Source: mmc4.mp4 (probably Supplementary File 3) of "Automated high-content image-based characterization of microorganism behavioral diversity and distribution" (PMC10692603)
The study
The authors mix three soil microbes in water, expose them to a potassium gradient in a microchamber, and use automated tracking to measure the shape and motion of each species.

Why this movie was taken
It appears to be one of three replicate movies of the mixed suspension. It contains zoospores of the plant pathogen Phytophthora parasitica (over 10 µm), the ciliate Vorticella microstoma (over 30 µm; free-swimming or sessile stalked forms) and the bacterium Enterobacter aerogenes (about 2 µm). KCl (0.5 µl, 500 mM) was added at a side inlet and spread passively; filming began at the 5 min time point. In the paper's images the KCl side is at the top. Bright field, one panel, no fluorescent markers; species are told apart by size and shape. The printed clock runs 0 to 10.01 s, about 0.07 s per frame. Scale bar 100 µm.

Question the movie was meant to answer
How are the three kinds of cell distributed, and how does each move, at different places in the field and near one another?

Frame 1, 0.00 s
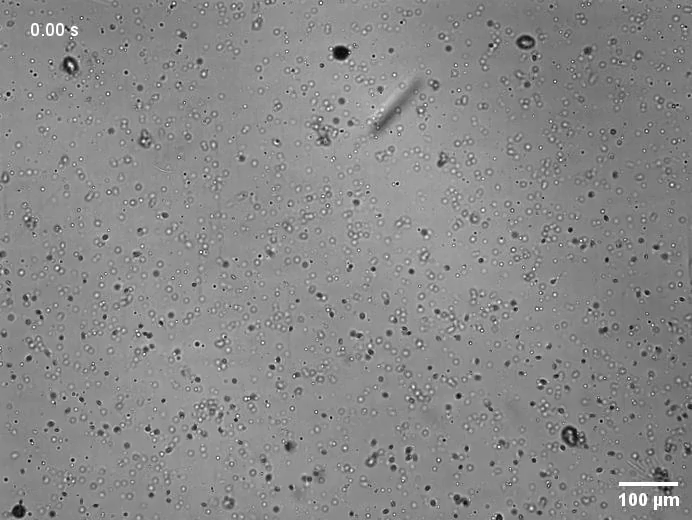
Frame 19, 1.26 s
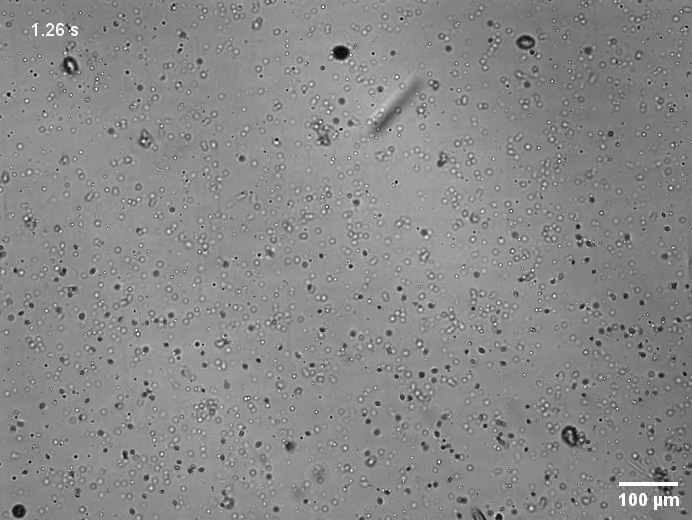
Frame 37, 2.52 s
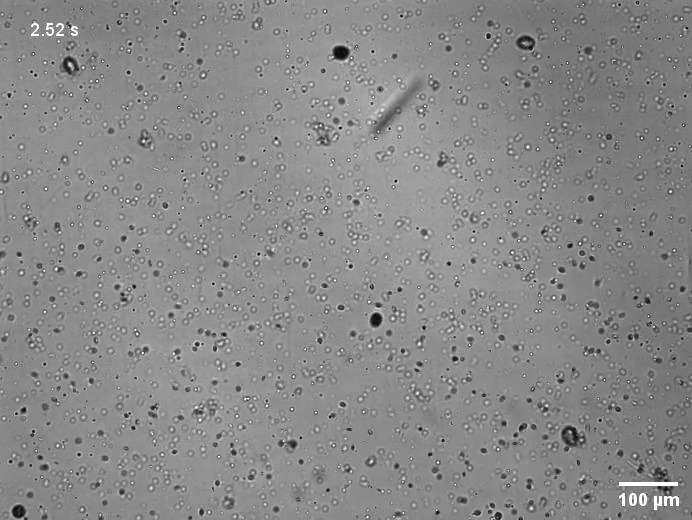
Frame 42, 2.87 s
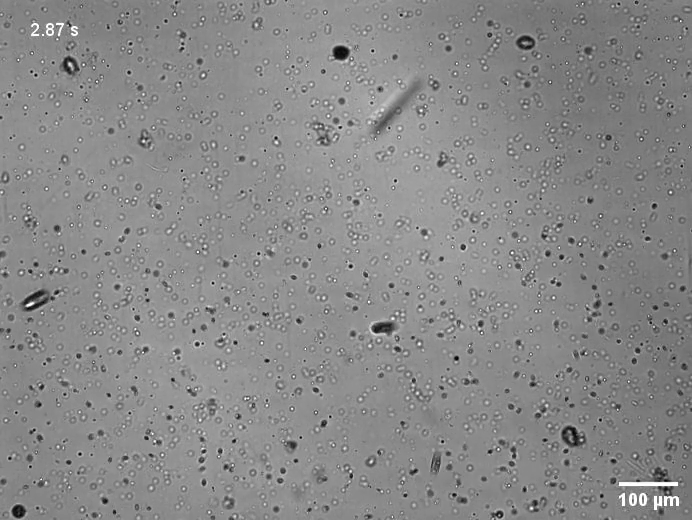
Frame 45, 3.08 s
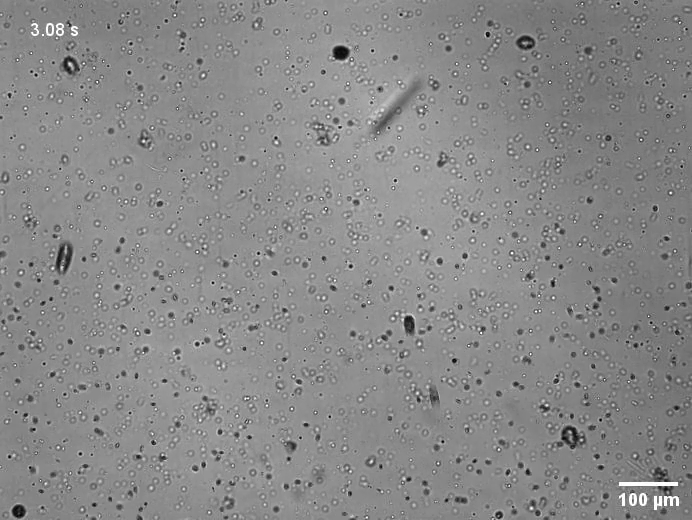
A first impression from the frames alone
Zoospores hold a sharp population edge by turning back individually. Seen: cells swimming at about 110-140 µm/s would blur a steep edge within seconds, yet it stays in place for 10 s. Cells heading toward the KCl slow, swing round and leave. By the notes' tracking, the fraction turning back soon rises from about one in six deep in the population to about four in five near the edge. Established: potassium repels P. parasitica zoospores and redirects them. Inference: the cells act on a local potassium level or slope, each drawing the same line without aggregating. Ten seconds is short against about five minutes of diffusion, so a still edge cannot separate a moving salt contour from a fixed cause.

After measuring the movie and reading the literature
Zoospores reverse individually at a salt-side edge
Swimming spores of a plant pathogen keep a sharp boundary facing a potassium source because spores heading toward the salt side stop abruptly and nearly reverse there, 4 to 7 times as often as spores at the same depth heading away.

What cannot be tested comes first: no movie has a water, sodium or osmotic control, and salt was not mapped. That potassium is the cue is inherited from earlier work, and sensing is inferred.

What is seen: Phytophthora zoospores fill the part of the field away from the KCl inlet and leave the salt side almost free of swimmers. In the main movie the edge stays within error for 10 s, with a 10-90% width near 100 µm. Unbiased walkers with the deep cells' own runs would put 10% of cells past it by 3 s; only 2-3% are there. Stillness is less certain in the other two movies, where fits are noisier.

Cells keep the edge by turning. In the main movie the share of salt-ward cells that come back rises from 17/117 deep in the population to 34/44 at the edge; outward cells crossing the same level come back 5 times in 54. Drift is tiny, and only 2 of 1,678 long tracks stop within 60 µm of an edge.

The turn is the usual stop-and-turn. Speed holds until about 0.2 s before it, as in turns far from the edge, so 'slowing' is not special. Two things differ, in 3 of 3 replicates, with the edge fitted on the other half of the tracks. First, heading: within 60 µm of the edge salt-ward cells turn 6.5, 5.2 and 3.7 times as often as outward cells (243 turns in 178 s against 56 in 201 s); deep down the ratios are 0.8, 1.1 and 1.2. Leaving out 0.6 s after each turn keeps ratios of 5.5, 4.6 and 3.3. Second, angle: per-track medians are 162, 165 and 162 degrees at the edge and 124, 115 and 143 deep.

A rule based only on local salt level would turn both headings alike, so that half of the first reader's inference is disfavoured; response to a slope or to worsening conditions remains. Against a pure heading rule, outward cells in mmc3 turn somewhat more at the edge (0.38 against 0.24 per second), and its angle shift is small. 'Each drawing the same line' is too strong, since the response builds over about 100 µm. Ten seconds cannot separate a fixed edge from one creeping with diffusion.

The paper plots the empty zone (Fig. 1f, graphical abstract) and calls it negative chemotaxis, without turning statistics; Figs 2-4 and the supplement add none. Stop-and-turn swimming and potassium-induced direction changes are known; an attractant raises turning with concentration. Galiana 2019, the likeliest precedent, could not be opened. I rate this a quantified new case of a known behaviour.

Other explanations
1) Bulk flow or drift holds the edge (<3%): tile drift of background texture, mainly settled material, has medians under 0.1 µm/s; slow tracks near the edge average up to about 2.4 µm/s, against swimmers at 110-130. Flow higher in the chamber was not measured.
2) Cells stop or encyst at the edge (<5%): swimmers seen to stop, 4 of 414, 21 of 607 and 26 of 657 long tracks; within 60 µm of the edge 0, 1 and 1. Track loss is not raised there in the main movie (6/50 against 23/140 deep). Earlier stopping may explain the immobile cells beyond.
3) Position-only klinokinesis (about 10%): predicts no heading difference; observed 3.7-6.5-fold. A small place effect may coexist (mmc3).
4) Circular edge definition (<3%): effect survives when the edge is fitted on the other half of the tracks, and an unbiased walk does not keep an edge.
5) Swimmers leave focus beyond the edge (about 5%): contradicted by cells seen returning, 34/44 in the main movie; depth itself not measured.
6) Osmotic, chloride or general ionic repulsion (about 25%): cannot be separated from potassium here. A Vorticella cue is unlikely: the edge spans the field, sessile cells are local.
7) Creeping salt contour or fixed cause: not separable; 1-2 µm/s (rough diffusion estimate) is 10-20 µm in 10 s, inside the error.

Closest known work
Nearest opened: PMC10692603 (source; empty zone and negative chemotaxis, no turning statistics) and PMC9068220 (eLife 2022, passages opened): P. parasitica in water swims in runs broken by stops and turns, and it cites earlier work that potassium lowers speed and causes immediate directional changes and circling. What is left as new: at the salt-side edge the stop-turn rate depends on heading, and the angle shifts toward reversal, counted in 3 replicates.
PMC7718214 (passages opened): negative chemotaxis toward K+ below 1-4 mM, then swarming, bioconvection and aggregation; collective, no turn statistics in what I read.
PMC11554144 (passages opened): an attractant, glutamate, raises tumble rate with concentration; there concentration, here heading.
PMC7409359 and PMC12223298, passages opened: aggregation transcriptome and membrane proteome; no turning statistics seen.
PMC8390861 (opened): Salmonella turn angle depends on heading in a gradient; same principle, other organism.
PMC9946239 (abstract only): Paramecium avoiding reaction, general analogue.
NOT READ: PMC6731506 (Galiana 2019, potassium guidance of the same species; unavailable). It may already report part of this.

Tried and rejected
Bulk drift; stopping at the edge; unbiased random walk; circular edge definition (held-out edge); post-turn pause as the whole cause (the pause itself exists, rates are low 0.2-0.6 s after a turn at all headings); handedness (left fraction 0.48-0.56); gradual slowing before the turn; pile-up behind the edge. Withdrawn: my earlier '5-10 fold'; the held-out, track-level test gives 3.7-6.5. Not claimed: sideways cells end heading away in 65% of edge turns (n=82) against 53% deep (n=182).

